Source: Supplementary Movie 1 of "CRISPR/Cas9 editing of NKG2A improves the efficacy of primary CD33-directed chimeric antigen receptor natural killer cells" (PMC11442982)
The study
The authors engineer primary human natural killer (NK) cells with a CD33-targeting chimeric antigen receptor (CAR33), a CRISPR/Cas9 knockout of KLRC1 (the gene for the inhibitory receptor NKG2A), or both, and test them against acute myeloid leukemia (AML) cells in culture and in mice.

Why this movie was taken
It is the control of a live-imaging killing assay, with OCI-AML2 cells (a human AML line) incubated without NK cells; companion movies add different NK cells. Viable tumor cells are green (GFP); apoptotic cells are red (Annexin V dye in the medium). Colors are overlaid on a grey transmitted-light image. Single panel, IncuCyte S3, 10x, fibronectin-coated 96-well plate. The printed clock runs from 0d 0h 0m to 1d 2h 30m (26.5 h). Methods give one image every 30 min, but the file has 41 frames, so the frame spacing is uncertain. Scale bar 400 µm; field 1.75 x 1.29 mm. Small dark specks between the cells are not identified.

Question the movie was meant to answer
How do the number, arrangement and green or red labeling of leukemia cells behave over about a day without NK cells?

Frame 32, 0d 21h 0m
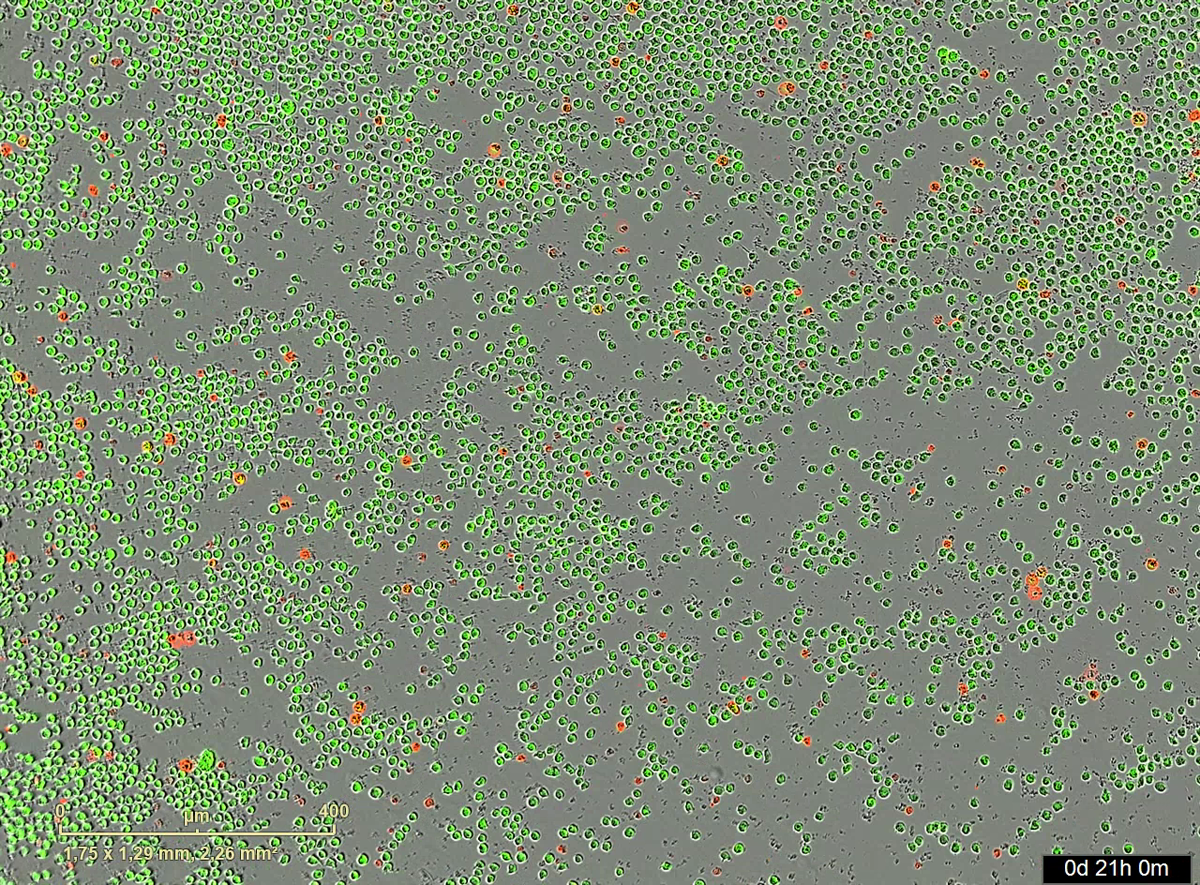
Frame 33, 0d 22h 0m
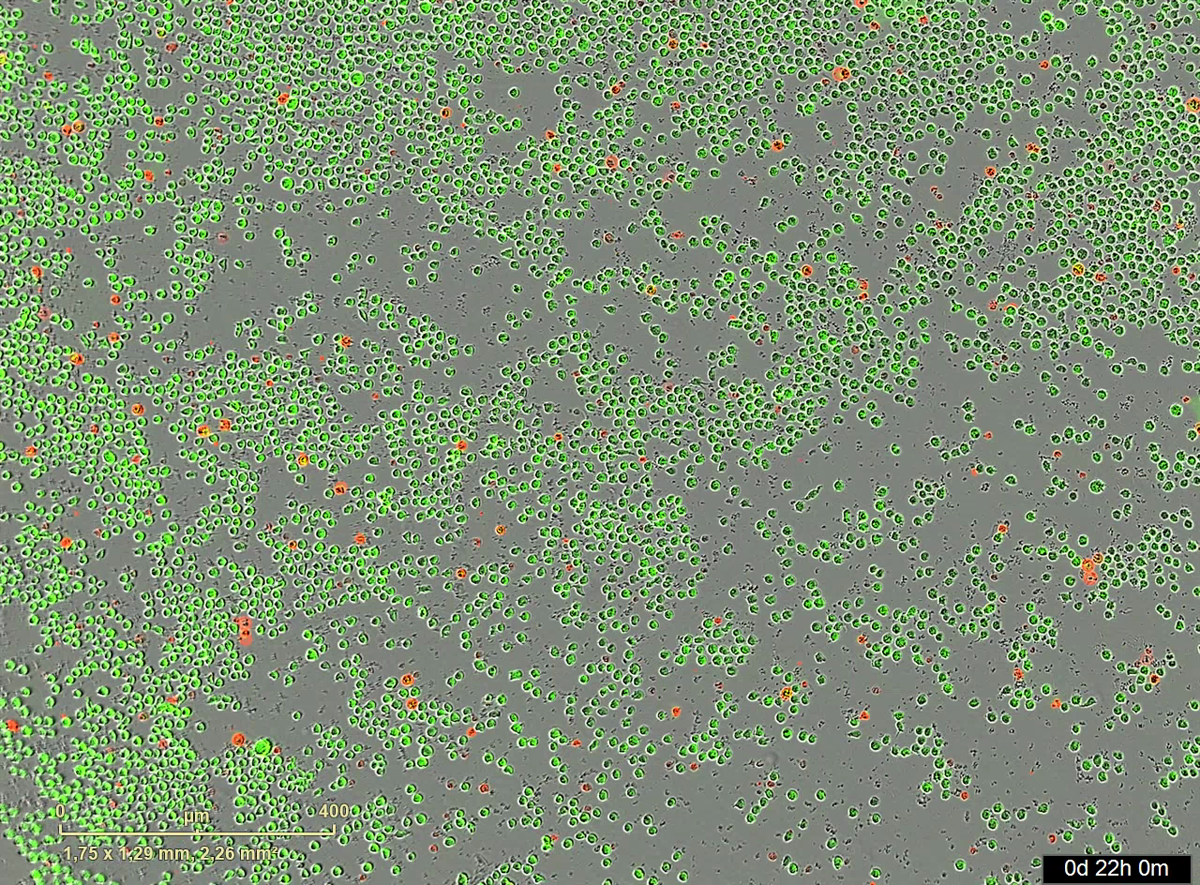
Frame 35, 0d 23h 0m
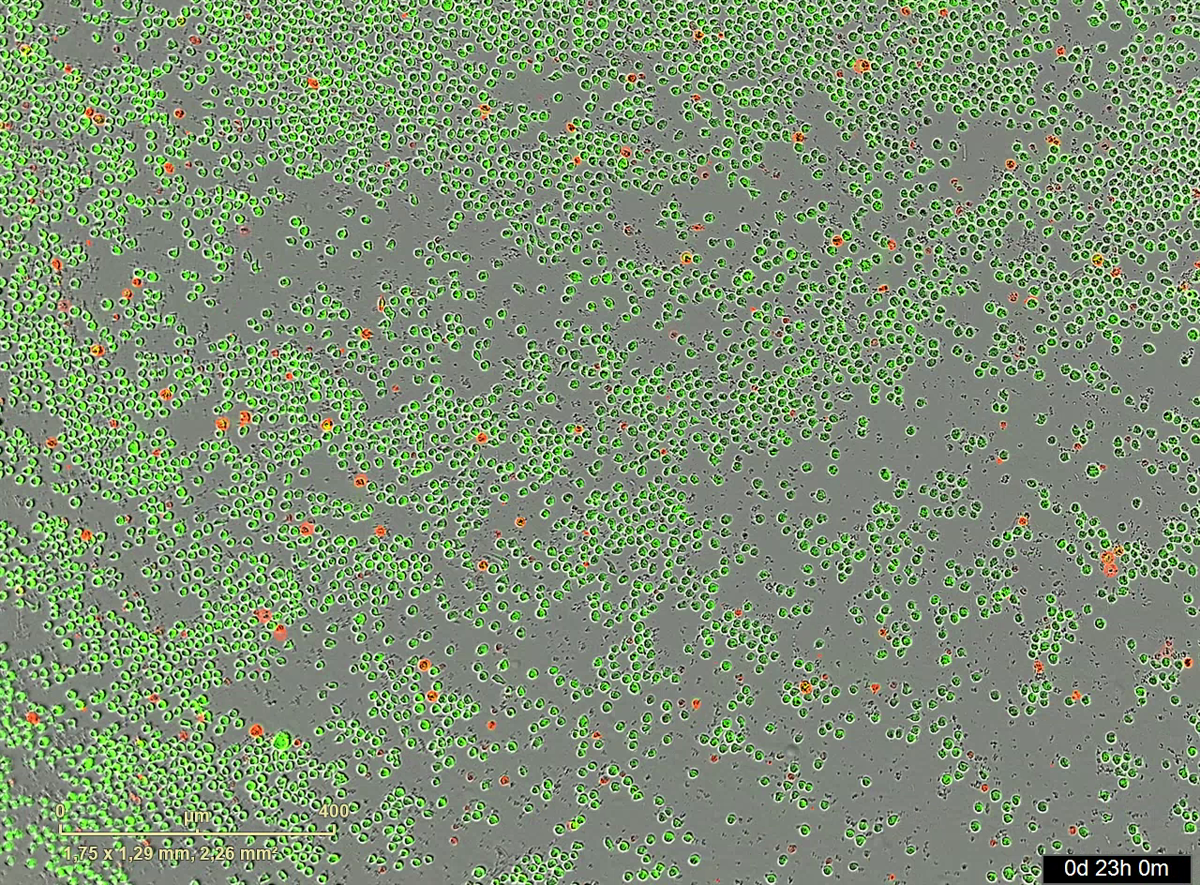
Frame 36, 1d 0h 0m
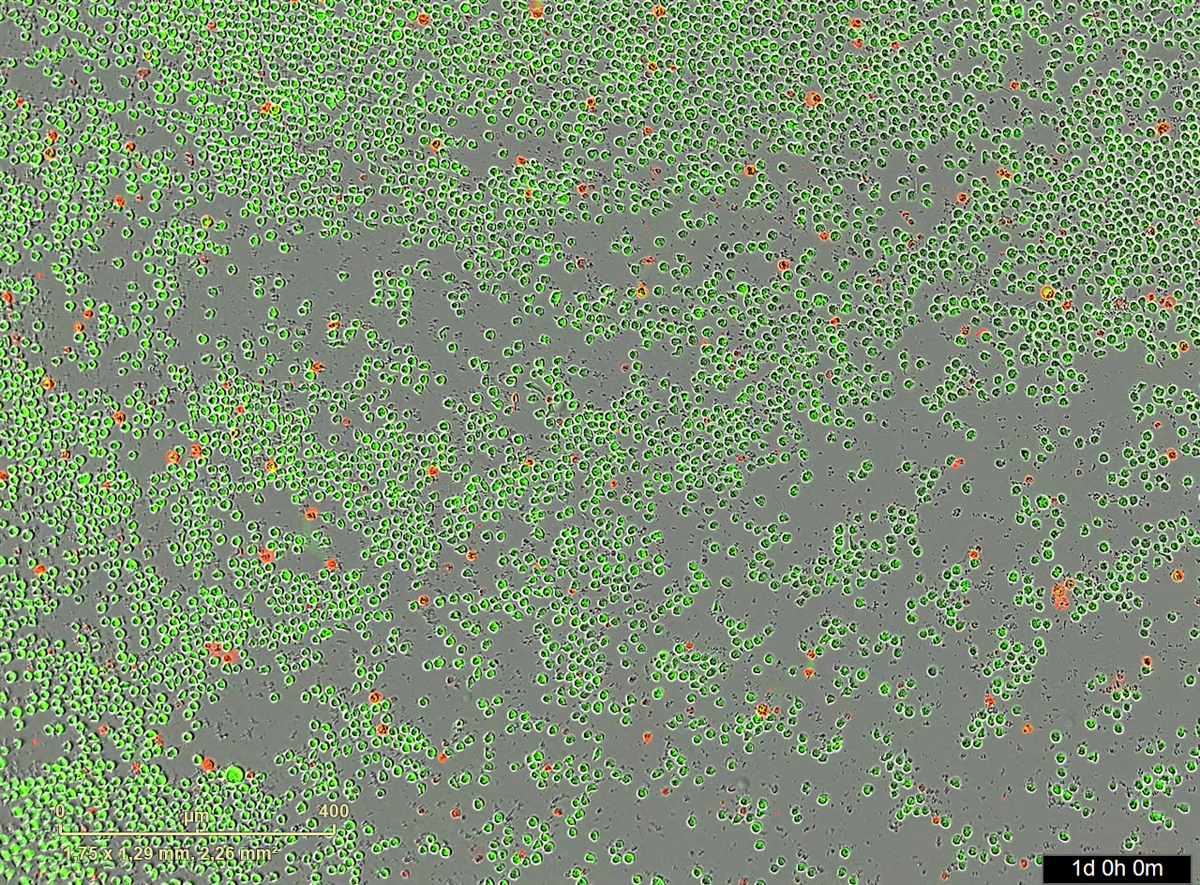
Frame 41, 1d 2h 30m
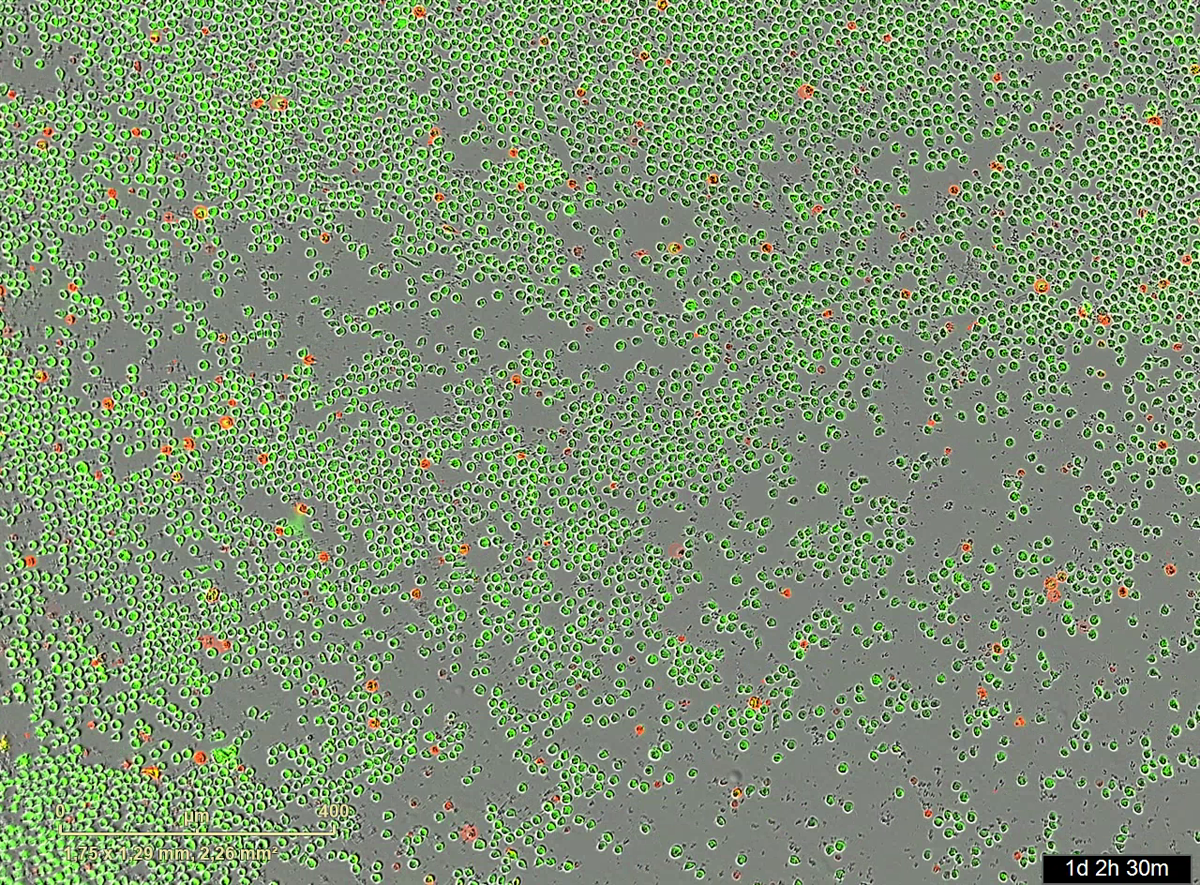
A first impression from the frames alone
A thinly spread GFP-positive patch lies between corpses that draw together: possible macrophage-like blast handling dead cells. Frames: a diffuse GFP haze several cell diameters across, unlike any round blast, appears by 1d 0h between three corpses and is still there at 1d 2h30. Over the same time one corpse shrinks and moves about two and a half diameters toward another, across the haze, while a third holds its place. By the last frame the corpse at the haze's upper end looks partly double-labelled, as if GFP cytoplasm overlay it. Inference: one flat, adherent cell may be spreading over fibronectin and pulling or engulfing corpses. Known: myeloid leukaemia lines can take on macrophage-like, phagocytic features. A bright GFP knot formed near apparently the same corpse by 20h and may be the same cell before spreading, but this link was not followed. Alternatives are an out-of-focus cell above the layer, GFP leaking from a ruptured cell, or a clump of debris.

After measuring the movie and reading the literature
Green web between dead cells: probably image processing
A faint green sheet that seems to stretch between three dead leukemia cells is probably an image-processing artefact, because a simple background-filter rule applied to the dead cells' positions alone roughly redraws it in all six frames and marks green patches at three other sites, although the unprocessed images needed to prove this are not available.

What would settle this comes first: the raw green channel. It is not available, so the mechanism below is inferred. What I can show is a geometric match.

The reader saw something that is in the pixels. Between three Annexin V-positive corpses in the left-centre of the field, a faint green sheet appears at about 23-24 h and is present in all of the last six frames. One corpse shrinks and moves about 42 um toward a second while the third keeps its place. That move is the second largest among 44 linked red objects.

The reader proposed a blast flattened on fibronectin and handling dead cells. A stretched cell would have arms and concave edges. But a disc-shaped background filter can draw the same figure. If dead cells read darker than background in green, for instance after correction for spill of the red dye, the background is underestimated wherever the disc cannot avoid a corpse, and the gap looks green.

Corpse positions alone, closed with a disc near 50 um in radius, overlap the patch by 0.75-0.94 in six of six frames at the best radius. At one fixed radius the overlap is 0.62-0.87 and beats a plain triangle and the best disc in six of six, narrowly in two. These frames are one event. Predicted zones are greener than matched background in seven of eight sampled main-movie frames, but before the event the effect averages only about 4 grey levels and one frame is negative. Three other sites in this movie hold green in the predicted zone, one of them picked by eye. The companion movies show enrichment in four of four.

Several results go against a complete account. In two of six frames, another frame's corpses fit better. Of 23 blind patches in the main movie 14 lie outside the prediction, as do 10 of the 14 largest in the companions. Those patches need another source, such as leaked GFP or out-of-focus material. The rule also does not predict why one side is brighter. I therefore claim an artefact for this patch, at about 85%, and not for all green haze in these movies.

The corpse's movement is real and its cause untested. I saw no bright knot become the haze, but did not track it formally.

Fig. 4 and the paper passages and peer review passages read do not mention the patch. The nearest paper opened, PMC8418531, shows background-subtraction artefacts of a related kind in ratio imaging. The practical point is small: faint green between Annexin V-positive cells in such overlays should not be read as living cytoplasm without the raw channel.

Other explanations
1. One flat macrophage-like cell holding or pulling corpses (about 5%). For: a stretched cell also has concave edges tied to its anchors, the haze lasts at least six frames, and B really moves. Against: similar corpse-tied haze at three other main-movie sites; no distinct cell outline by eye in the blue channel, although the green overlay darkens that channel. No adhesion, membrane or internalisation test is possible. 2. Leaked GFP or debris (about 5%). For: haze outside the predicted zones exists (14 of 23 main-movie patches, 10 of 14 largest elsewhere), so another source of diffuse green is present. Against, for this site: arms ending on all three corpses and a shape that changes with B. 3. Out-of-focus cell above the layer (about 3%). It may explain other patches; it does not predict three arms. 4. Compression or display smear (about 2%). Blockiness is visible but does not predict these arcs. B's movement is separate: pushing by neighbours or detachment are possible and untested.

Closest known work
PMC8418531 is the only related paper opened (passages). Same: background subtraction can create false signal patterns in two-channel live imaging. Different: ratio biosensors at cell edges, not a web between dark objects, and not IncuCyte. Not opened, listings only: PMC2914730 (top-hat background subtraction for spots) and PMC7899518 (stray-light subtraction); PMC8699809 and PMC8884892 (true macrophages eating AML cells). What is left is one instance of a processing artefact, with no new biology. No paper on this exact pattern was found in five searches.

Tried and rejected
The upper right of the full field held no such haze. A blind opening filter picked dense cell sheets. Cumulative phase-correlation drift was unreliable, so corpse positions were used. Two scripts failed or returned nothing. Radii of 52-69 px mostly fit poorly. Unexplained: 14 of 23 blind main-movie patches (frames 1, 15-21, 31-33, two in 37) and 10 of the 14 largest patches in other movies lie outside the prediction. Not run: a forward model with spill compensation, since its coefficients are unknown.

